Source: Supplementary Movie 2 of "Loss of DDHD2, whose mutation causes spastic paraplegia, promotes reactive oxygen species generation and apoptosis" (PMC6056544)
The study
The authors use DDHD2 knockout mice and cells to ask what this intracellular phospholipase A1, mutated in the hereditary spastic paraplegia SPG54, does for mitochondria and in oxidative stress.

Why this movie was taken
It is the active-site mutant half of a pair with wild-type DDHD2. Immortalized DDHD2 knockout mouse embryonic fibroblasts stably express DDHD2-S351A-mCherry (active-site serine replaced by alanine). They were treated with 0.1 mM t-BHP, an oxidant, for 30 min, then with 0.1 µM MitoPeDPP, a fluorescent sensor of lipid peroxidation in mitochondria, for 15 min, and filmed live on a laser scanning confocal at 37 °C. Single panel; from the usual colours of the dyes, red should be DDHD2-S351A-mCherry and green MitoPeDPP, with yellow where they overlap (the text does not state the colours). Images every 1 s; no clock or scale bar is visible in the frames shown.

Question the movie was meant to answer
How does the mutant protein move and where is it, over time, relative to the MitoPeDPP signal?

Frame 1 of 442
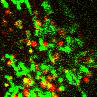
This is part of a mouse fibroblast that lacks its own DDHD2 and carries only the S351A version, about 45 minutes or more after oxidant exposure began. DDHD2 is a phospholipase A1 that normally cleaves a fatty acid from phospholipids, using serine 351 as its nucleophile. With alanine there, the protein cannot catalyse, but it may still find membranes, so the experiment separates targeting from enzyme activity. t-BHP promotes lipid peroxidation. MitoPeDPP gathers in mitochondria and fluoresces once hydroperoxides oxidise it, although t-BHP itself might contribute.

The mitochondria already report oxidation: MitoPeDPP fills short rods, bent and branched pieces and a loop, densest in one part of the field and fading toward a nearly empty region, probably the thin cell margin. The short pieces could reflect stress-induced fragmentation, but no untreated cell is shown.

The mutant protein is concentrated in discrete puncta over a weak background. Some puncta sit apart from mitochondria, others abut a rod's side or tip, and a few clusters overlap MitoPeDPP. The puncta may be vesicles, aggregates or lysosomes, where mCherry persists. At this resolution overlap cannot distinguish attachment from chance proximity among crowded organelles; whether a punctum stays with its mitochondrion as both move will be more informative.

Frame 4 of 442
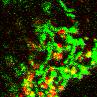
The cell itself probably did little here; the optical section most likely moved to another depth. Between the second and third frames, within about a second, mitochondria vanish across one whole side and a denser, more connected-looking set appears on the other, too fast and too coordinated for transport, fission or a wave of lipid peroxidation. Several mutant DDHD2 puncta in the middle keep nearly the same places, which argues against a simple sideways shift. Once the new plane is reached, both organelles hold their arrangement to the next frame.

The new section shows the mutant protein beside mitochondria at more than one depth. Two puncta that were mostly distinct before the shift now appear within MitoPeDPP-positive mitochondria, but this could be vertical stacking rather than recruitment, so apparent overlap depends partly on focus.

Two earlier guesses weaken: the empty region now contains a mitochondrial thread, so it was not simply thin margin, and some short mitochondria may have been slices of longer ones.

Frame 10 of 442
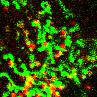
The mitochondria probably did not change oxidation state over these six seconds; the focal plane drifted back through a tilted or uneven part of the cell. Curved, MitoPeDPP-positive mitochondria sharpen step by step on the side that had gone dark, while the dense mass opposite dims and breaks up and the isolated thread fades. This reciprocal change fits refocusing better than new peroxidation or fission, and shows that the missing mitochondria were out of plane, as suspected.

Several mutant puncta can still be followed. The two brightest central ones shift by less than about their own width, and another stays beside a bent mitochondrion for the last few frames. This looks like confined jitter rather than long-range transport, perhaps from tethering or simple crowding. A nearby cluster rearranges, with its overlap with MitoPeDPP changing from second to second, so contact there is unstable or partly focal. Mutant DDHD2 can therefore sit close to oxidised mitochondria, but recruitment is not shown.

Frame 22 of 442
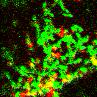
The mitochondria most likely kept their oxidation state through these 12 seconds. On one side MitoPeDPP-positive mitochondria fade, partly recover in a single second at frame 14, and fade again until frame 20; a dense, connected set then returns within two seconds, while the curved mitochondria opposite dim. The returning layout, with its detached thread, resembles the one after the first jump, and the scene does not shift sideways, so focus probably drifts slowly and then snaps back. The intervening dimming is therefore not evidence that mitochondria were lost or that the probe bleached.

Before this jump, mutant DDHD2 puncta behave differently from one another. One stays beside the same bent mitochondrion for roughly ten seconds, and both dim together at the jump, which fits tethering better than a passing encounter, though both may simply be immobile. A lone punctum near the cell margin shifts inward by more than its width and ends beside mitochondria, though its identity is uncertain between frames. One of the two central puncta is lost as a separate spot, apparently joining the neighbouring cluster, so my earlier "confined jitter" does not describe every punctum.

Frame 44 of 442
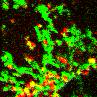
Mutant DDHD2 puncta differ in how long they stay beside mitochondria, so losing catalysis has neither frozen them in place nor prevented lasting proximity. A pair of central puncta beside a column of MitoPeDPP-positive mitochondria resolves over about ten seconds into three spots. The uppermost then stays against or over the column, while the lowest ends across a gap from it. The middle one fades, reappears and is gone again, so it may leave the plane or join its neighbour. The short, stepwise displacements suggest jostling or brief transport rather than a sustained run, but identities are uncertain.

Away from this column, a punctum keeps its MitoPeDPP-positive partner throughout these 22 seconds, strengthening the case for tethering, though shared confinement remains possible.

The mitochondrial network on one side dims until about frame 37, then partly recovers, while curved mitochondria opposite sharpen early and persist. Focus drift probably explains most of this; mitochondrial rearrangement may contribute, but a change in lipid peroxidation is not shown. Puncta that seemed to merge earlier may likewise have been unresolved or out of focus.

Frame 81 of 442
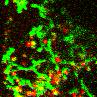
Mutant DDHD2 puncta can stay beside mitochondria for tens of seconds, which fits tethering, but they are not simply carried along with them. One punctum on the central mitochondrial column holds its place for all 37 seconds, although by the end MitoPeDPP marks a thin thread beside it and a separate clump. Something other than that mitochondrion, perhaps cytoskeleton or crowding, may hold it. A lower punctum, earlier across a gap, meets the column within about 12 seconds, is ringed by MitoPeDPP at frame 63, is indistinct at 69, and sits bright against the thread at 81, if it is the same one. The long-lived pair beside the column stays together but changes orientation, as a loosely linked pair would.

A looped mitochondrion keeps its hole until about frame 69, then appears as a rod, perhaps through opening or tilting. A short rod lies apart from a long tubule until frame 79 and meets it at 80, making a Y; touching and fusion would look alike here. The wider network brightens together between about frames 57 and 60, then fades as a thread emerges in the formerly empty area, again favouring refocusing over changed peroxidation.

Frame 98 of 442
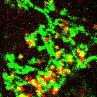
Mutant DDHD2 keeps its long-lived mitochondrial neighbours while those mitochondria change shape. One punctum holds its place at the top of the central column for all 17 seconds. A lower one stays along the column, though it fades around frame 87 and its identity is less secure. The linked pair turns again as a bent MitoPeDPP-positive mitochondrion comes against it. Lasting contact therefore does not require catalysis, although chance crowding could still explain it.

The Y formed at frame 80 lasts only about three seconds: the short rod is separated from the long tubule again by frame 83 and stays so through several focal changes. Because the two were separate before they met, a brief contact, or a kiss-and-run fusion, fits better than fission of an established branch; nothing here reports content mixing. A small spot carrying both signals ends farther from its neighbouring rod; if it is the same spot as at 81, not every association lasts. It could be a mitochondrial fragment or an autolysosome.

By frame 98 the network opposite sharpens within one second while the marginal thread disappears, so the added overlap there is probably refocusing rather than recruitment.

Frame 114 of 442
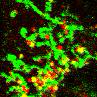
Mitochondria are reshaping around mutant DDHD2 puncta that largely stay where they were. The upper central punctum hardly moves for 16 seconds while the MitoPeDPP-positive column thins and draws aside, supporting the idea that something besides this mitochondrion holds it. Lower down, what is probably one punctum first overlaps the mitochondrial clump, then from about frame 109 sits distinctly against its edge, so its overlap was probably surface contact or stacking, not entry.

The linked pair remains at the base of a mitochondrion that extends an arm from about frame 106, ending in a bulb by 114. Motor-driven pulling could do this, though an arm tilting into focus would look similar. The pair does not travel with the tip, and catalysis is evidently not needed for it to stay.

The small dual-signal spot I described as separating now lies closer to its rod again, mainly because the rod shifted, so that was not a lasting release. A rounded MitoPeDPP-positive body newly visible from frame 113, apart from the larger mitochondria, has mutant signal at its side; it may be a fragment, an autolysosome or a body that came into focus.

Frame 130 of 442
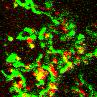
Mutant DDHD2 can follow a mitochondrion as it reshapes, which strengthens the case for tethering without catalysis. The lower central punctum stays beside the mitochondrial clump until frame 119, shifts by more than its own width by 122, then settles. The clump becomes a slender arm ending at the punctum, although tilting or sliding through focus could contribute.

The mitochondrion above the linked pair curls progressively from a hook into a near-closed ring by frame 127. One mutant punctum remains against its base while its partner swings away, so the pair rotates about this contact. The arm I described as extending may therefore have been bending.

The rounded MitoPeDPP-positive body is mobile and carries mutant protein with it. It shuttles back and forth by more than its own width until about frame 120, runs inward several diameters by 122, then slows and stops by about 126, a back-and-forth, stop-and-go run that fits motor transport. When it is fastest, as at 117 and 120, its two signals look apart, the mutant one ahead along the path, and they coincide again a second later; this fits the two channels being recorded one after the other rather than a body coming apart. It could be an autolysosome, a mitochondrial fragment or a linked pair of vesicles. The small dual-signal spot again abuts its rod.

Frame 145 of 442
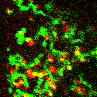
Mutant DDHD2 puncta keep close company with mitochondria while changing how they touch them, which suggests loose, multi-point association rather than a fixed anchor. The rounded dual-signal body meets the end of the curled mitochondrion above the linked pair by frame 133, and is still recognisable at its edge at 138. The ring then opens and, between 137 and 140, contracts into a lobed clump; fusion is possible, but touching alone would look the same. The pair swings round in those same seconds, leaving its dual-signal member nearest the mitochondrion and the other outside, so my earlier pivot about one fixed contact does not hold if identities are right.

A mixed cluster stays compact until 137, divides into two parts by 140, and forms a row by 143. Its members may be separate vesicles lining up along a mitochondrion or cytoskeletal track. Nearby, a curved mitochondrion appears as a ring around mutant puncta from about 135 onward. This shows that close packing survives loss of catalysis, but not that the puncta were engulfed or drove the bending.

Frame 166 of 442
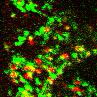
Mutant DDHD2 puncta slide along mitochondria and swap close neighbours, so without catalysis their proximity is lasting but mobile. The upper central punctum holds until about frame 155, then moves more than its own width up the flank of its MitoPeDPP-positive mitochondrion without obviously losing contact. A mobile tether or transport along a track could do this. The linked pair stays nearly in place while the lobed mitochondrion beside it is drawn into a beaded chain by 166. A narrow gap then separates them, so this contact seems intermittent, and what links the two puncta is more durable.

The mitochondrial ring opens by 149 and is a straight rod by 152, while its puncta spread to one side. They were probably never enclosed. The row also breaks up and regroups repeatedly, ending as an upper band and a lower pair, which suggests separate jostling vesicles rather than one rigid aggregate.

Tubules nearer the margin fade or break into spots; fragmentation and focus drift cannot be separated here.

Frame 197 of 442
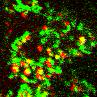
Mutant DDHD2 puncta both leave and regain mitochondria in these 31 seconds, so proximity without catalysis is reversible. What is probably one punctum stays at the edge of the crowded cluster until frame 171, is farther out by 176, steps again between 181 and 187, then rests in a mitochondrion-poor gap. Brief transport could explain these steps, and my earlier statement that proximity is lasting was too general. The linked pair does the opposite: its gap closes by about 181, and by 192 mutant signal lies along the flank of that mitochondrion, which now forms a long curved tubule. The beaded chain had therefore not been permanently fragmented, though fusion is unproven.

In the cluster, mutant signal caps rounded MitoPeDPP-positive bodies, but the cap's position changes between 187 and 197. Mobile neighbours or rotation fit better than a fixed coat; autolysosomes remain possible.

Farther away, a tubule curls into a ring by 192, then abuts its neighbour. Oxidative stress can produce ring mitochondria elsewhere, but no untreated cell is shown here.

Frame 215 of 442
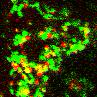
Mutant DDHD2 puncta exchange between mitochondria in short runs, confirming that proximity without catalysis is reversible in both directions. The punctum resting in the mitochondrion-poor gap stays until frame 200, jumps more than its own width by 203 to a neighbouring mitochondrion, then keeps pace beside it as it compacts to 215. Another leaves the flank of the central row between 206 and 212 and pauses between mitochondrial groups. Since nearby puncta move differently, stage drift is unlikely; intermittent motor transport fits, though identities are inferred.

The curved tubule beside the linked pair draws up into a lobed clump by about 209, opening a gap toward the crowded cluster, while a mutant punctum holds at its flank. Its repeated switch between tubule and clump suggests folding, though focus may contribute.

Nearer the margin, a dual-signal body travels steadily for about 12 seconds, then slows where mitochondria form an arc. Its two signals stay together, favouring a real association, or an autolysosome, over chance stacking.

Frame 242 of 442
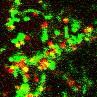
Mutant-bearing bodies and a mitochondrial tip share one path here, the closest link yet between DDHD2 movement and mitochondrial reshaping. Several small bodies with both signals appear beside a branched mitochondrion from about frame 226, run past its tip by 230, and form a chain toward the next clump by 232. The tip then extends along this chain, nearly reaching the clump by 237, and draws back by 241 with a mutant-bearing body at its end. A shared cytoskeletal track would explain this, as would bodies pulling the tip; the order shows bodies first, not that they did the pulling. The mitochondrion's side thread bows into an arch apparently separated from its distal piece by about 233; focus could hide a bridge.

Elsewhere, two mutant puncta on one mitochondrial clump part company. One leaves the lower side by frame 219 and by 224 lies beside another punctum atop the central row. The other stays at the upper edge as the clump narrows into a rod from about 229, ending at the rod's tip by 242, perhaps a contact site. The punctum I described as pausing between groups hardly moves for all 27 seconds while the neighbouring mitochondrial arc breaks into short rods and a round body, suggesting it is held by something other than a mitochondrion.

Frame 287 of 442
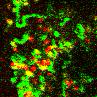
A mitochondrion whose branches were separate appears to rejoin, so the network is still remodelling in both directions under oxidant. The arch's free end turns downward from about frame 257 and becomes an arm by 272. It meets the foot of the neighbouring tubule by 279, and by 287 MitoPeDPP marks one smooth U-shaped bend. This fits fusion, but without evidence of content mixing, close apposition remains possible. One mutant DDHD2 punctum stays beneath the arch for most of this time without following the moving end.

The punctum I placed at a rod's tip separates from it by 249, so that was not a stable contact site; another then sits at the rod's flank until 279. Nearby, a punctum probably follows the end of a mitochondrion as it bends, despite a gap at 279. Two dual-signal spots leave the same mitochondrion by 249 but keep both signals, suggesting autolysosomes or mitochondrial fragments.

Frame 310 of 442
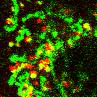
The apparent mitochondrial fusion does not last: the U-shaped bend breaks within about four seconds, so my earlier rejoining was at best transient and may have been only close apposition. The rounded bottom piece lies apart by frame 291, while the arch briefly touches the tubule higher up at 295 and is separate again from 299. The bottom piece appears to rejoin the tubule instead by 302, forming a hook that by 310 curls partly around a mutant DDHD2 cluster. That cluster was already nearby, so the mitochondrion probably bent toward it; neither engulfment nor DDHD2-driven bending is shown.

Nearby, a mutant punctum paired with a dual-signal body from frame 291 stays against one mitochondrion for about 20 seconds as it folds from a shallow curve to a cup and then an arch. The pair rotates but keeps its place, favouring a flexible tether without catalysis, though shared confinement remains possible. In contrast, the punctum beneath the separated arch hardly moves, again suggesting it is held independently.

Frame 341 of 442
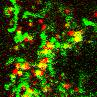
Mutant DDHD2 remains beside one mitochondrion through all 31 seconds of its reshaping, extending the case for a flexible tether that does not need catalysis. The paired punctum and dual-signal body stay under its flank as it goes from arch to cup, then V, then compact clump. A second mutant-bearing spot reaches the mitochondrion's opposite end by frame 320 and rises with that end by 325, staying there to 341. Moving with a bending tip is harder to explain by crowding, though a shared track could align both.

Other associations end. The hooked mitochondrion straightens to a short foot by 336, while the cluster it partly encircled lies farther up the tubule, so that curl was not lasting enclosure. Near the margin, a bright dual-signal body runs inward from about frame 318, still against a mitochondrial piece until about 322, then draws steadily away from it and stalls by about 332, where a mutant punctum comes to lie beside it. Its retained signals fit a motor-driven autolysosome or mitochondrial fragment.

The arch's descending arm disappears between 320 and 325, leaving a small detached piece; fission or loss of focus could explain this. The two mutant puncta beneath barely move.

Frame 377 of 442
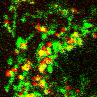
One mutant DDHD2 punctum leaves its mitochondrion while another stays, so contact durability differs between two sites on the same organelle. The clump opens into a clear ring by frame 347, unrolls to a bent rod by 365 and is compact again by 377. Throughout, a mutant-bearing dual-signal body stays at its lower flank, about 86 seconds since this pairing appeared, again without catalysis. The spot at the opposite end, which I used as evidence for tethering because it moved with the tip, still touches it until about 357, comes free by 359 and crosses the gap in about four seconds to the two puncta beneath the arch. All three gather into a compact group by 371, so those puncta were not permanently held in place. Its speed and retained dual signal fit a transported autolysosome or mitochondrial fragment.

A thin MitoPeDPP-positive thread becomes clear between the clump and these spots by 363–365 and persists. A faint trace along the same line precedes the departure, so the leaving spot probably did not draw it out; a tubule extending or coming into focus fits better.

Toward the margin, the stalled dual-signal body keeps its mutant neighbour as mitochondria crowd around it. The arch and hooked tubule dim after 365, which could be focus drift or mitochondrial breakup; it does not show reduced peroxidation.

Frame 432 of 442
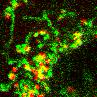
The mutant-bearing dual-signal body still holds onto its mitochondrion while other mutant puncta regroup, so this contact now spans about 140 seconds without catalysis if identity holds. The compact MitoPeDPP-positive clump turns during these 55 seconds and carries the body along its flank. The thin thread from the clump thickens into an arm that reaches the three gathered mutant-bearing spots around 388–398 and meets them again at 426, with a gap between and another at 429–431. By 432 a MitoPeDPP-positive arch spans the gap, with dual signal along its crest. Repeated meeting and parting fits a flexible tubule touching the spots better than one continuous mitochondrion, though a piece coming into focus would look similar.

Elsewhere, a mutant punctum stays put until about frame 405, then moves stepwise to lie beside a mitochondrial piece by 432, which fits intermittent transport. The bright pair near the crowded cluster closes up around 405–414, then separates again, so it had not fused.

Thin threads reappear from about 386 and sharpen near where tubules had dimmed, favouring focus drift over mitochondrial breakup.

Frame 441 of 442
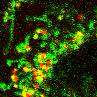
Mutant DDHD2 keeps one mitochondrial partner to the end while probably losing another, so contact without catalysis is neither abolished nor permanent. The mutant-bearing body stays on the flank of its MitoPeDPP-positive clump, now about 150 seconds if identity holds. Toward the margin, a mutant punctum, probably the one I described as arriving beside a mitochondrial piece, moves away within about three seconds and then rests across a gap, another short step-and-pause run.

The arch above the clump stays joined to its arm until about frame 440, but by 441 the arm, a round dual-signal body and the mutant-bearing crest look separate. It was therefore probably several apposed pieces rather than one bent mitochondrion, though fission or a bridge leaving focus is possible.

Beside the crowded cluster, one dual-signal body resolves into MitoPeDPP on one side and mutant protein on the other, consistent with two touching compartments that had been partly stacked. Across the field, mutant protein now coincides with MitoPeDPP more than in the first minutes, while mitochondria free of mutant protein are dimmer; bleaching and regrouping could both contribute. Dimming of the marginal arch and thread does not show reduced peroxidation.

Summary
In this fibroblast, DDHD2-S351A cannot catalyse but can still associate with organelles, while MitoPeDPP reports lipid peroxidation in mitochondria stressed by t-BHP. Mitochondria are already MitoPeDPP-positive at the start and keep remodelling for about 7.4 minutes. A rod and tubule join for only about 3 s (80–82 s), a ring opens into a rod by about 152 s, and a U-shaped junction at 287 s breaks within about 4 s. Between about 130 and 215 s, one mitochondrion appears to pass from ring to lobed clump, beaded chain, curved tubule and clump again. Mutant puncta sit beside, partly over or away from mitochondria, and alternate pauses with short runs. At about 226–241 s, mutant-bearing bodies line a path along which a mitochondrial tip extends and retracts. One mutant-bearing body stays with its partner from about 291 s to the end, while another leaves the same mitochondrion at about 358 s. Focus jumps explain the abrupt changes up to about 98 s; later sections change smoothly. No change in peroxidation is established. Motors and tethers are inferred, not seen.

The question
Partly answered. Mutant DDHD2 forms mobile puncta that lie on or against MitoPeDPP signal more often than the same pattern shifted sideways (about 70–90% against 40–55%), with contacts lasting from seconds to about 150 s. Losing catalysis therefore does not abolish proximity or movement. The two signals coincide increasingly, their pixel correlation rising from about 0.43 to 0.68, mostly after focus steadied. Regrouping, probe reaching mutant-bearing bodies, or dimming of other mitochondria could cause this; recruitment is not shown. Mutant-free mitochondria carry little mCherry signal, so spectral bleed-through is a small part of the overlap, but crowding and stacking remain. In the paper's wild-type movie, DDHD2 also sits in mobile bodies with MitoPeDPP, so the mutation does not create this overlap; the two movies differ in scaling and frame interval and are single cells. Whether oxidant matters needs untreated cells.

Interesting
Small bodies carry both signals and travel with both (about 113–126, 197–209 and 318–332 s). During the fastest steps the signals separate for one frame and rejoin, as sequential channel recording would produce. They could be autolysosomes, mitochondrial fragments or paired vesicles. I am confident they co-move, but not what they are. Deep-red LAMP1 and matrix markers, plus single-dye controls, would test this.

Mitochondria repeatedly curl, open, touch and compact within seconds to tens of seconds. Reversible folding and brief contact, perhaps through cytoskeletal pulling or swelling, could be mistaken for fission and fusion. I am moderately sure of the shape changes, less so of their cause. Fast volumetric imaging with photoactivated matrix protein, with and without t-BHP or nocodazole, would test this.

Puncta differ in mobility and contact duration, even on one mitochondrion. They may be different compartments. In Neuro-2a cells DDHD2 hydrolyses triglyceride yet lies in cytosol and near the Golgi rather than coating lipid droplets (PMC10665947), so Golgi-derived vesicles, lysosomes and aggregates are likelier than droplets. The variation is moderately certain, its cause speculative. Deep-red Golgi, lysosome and droplet labels with three-dimensional tracking of mutant and wild type would distinguish these.

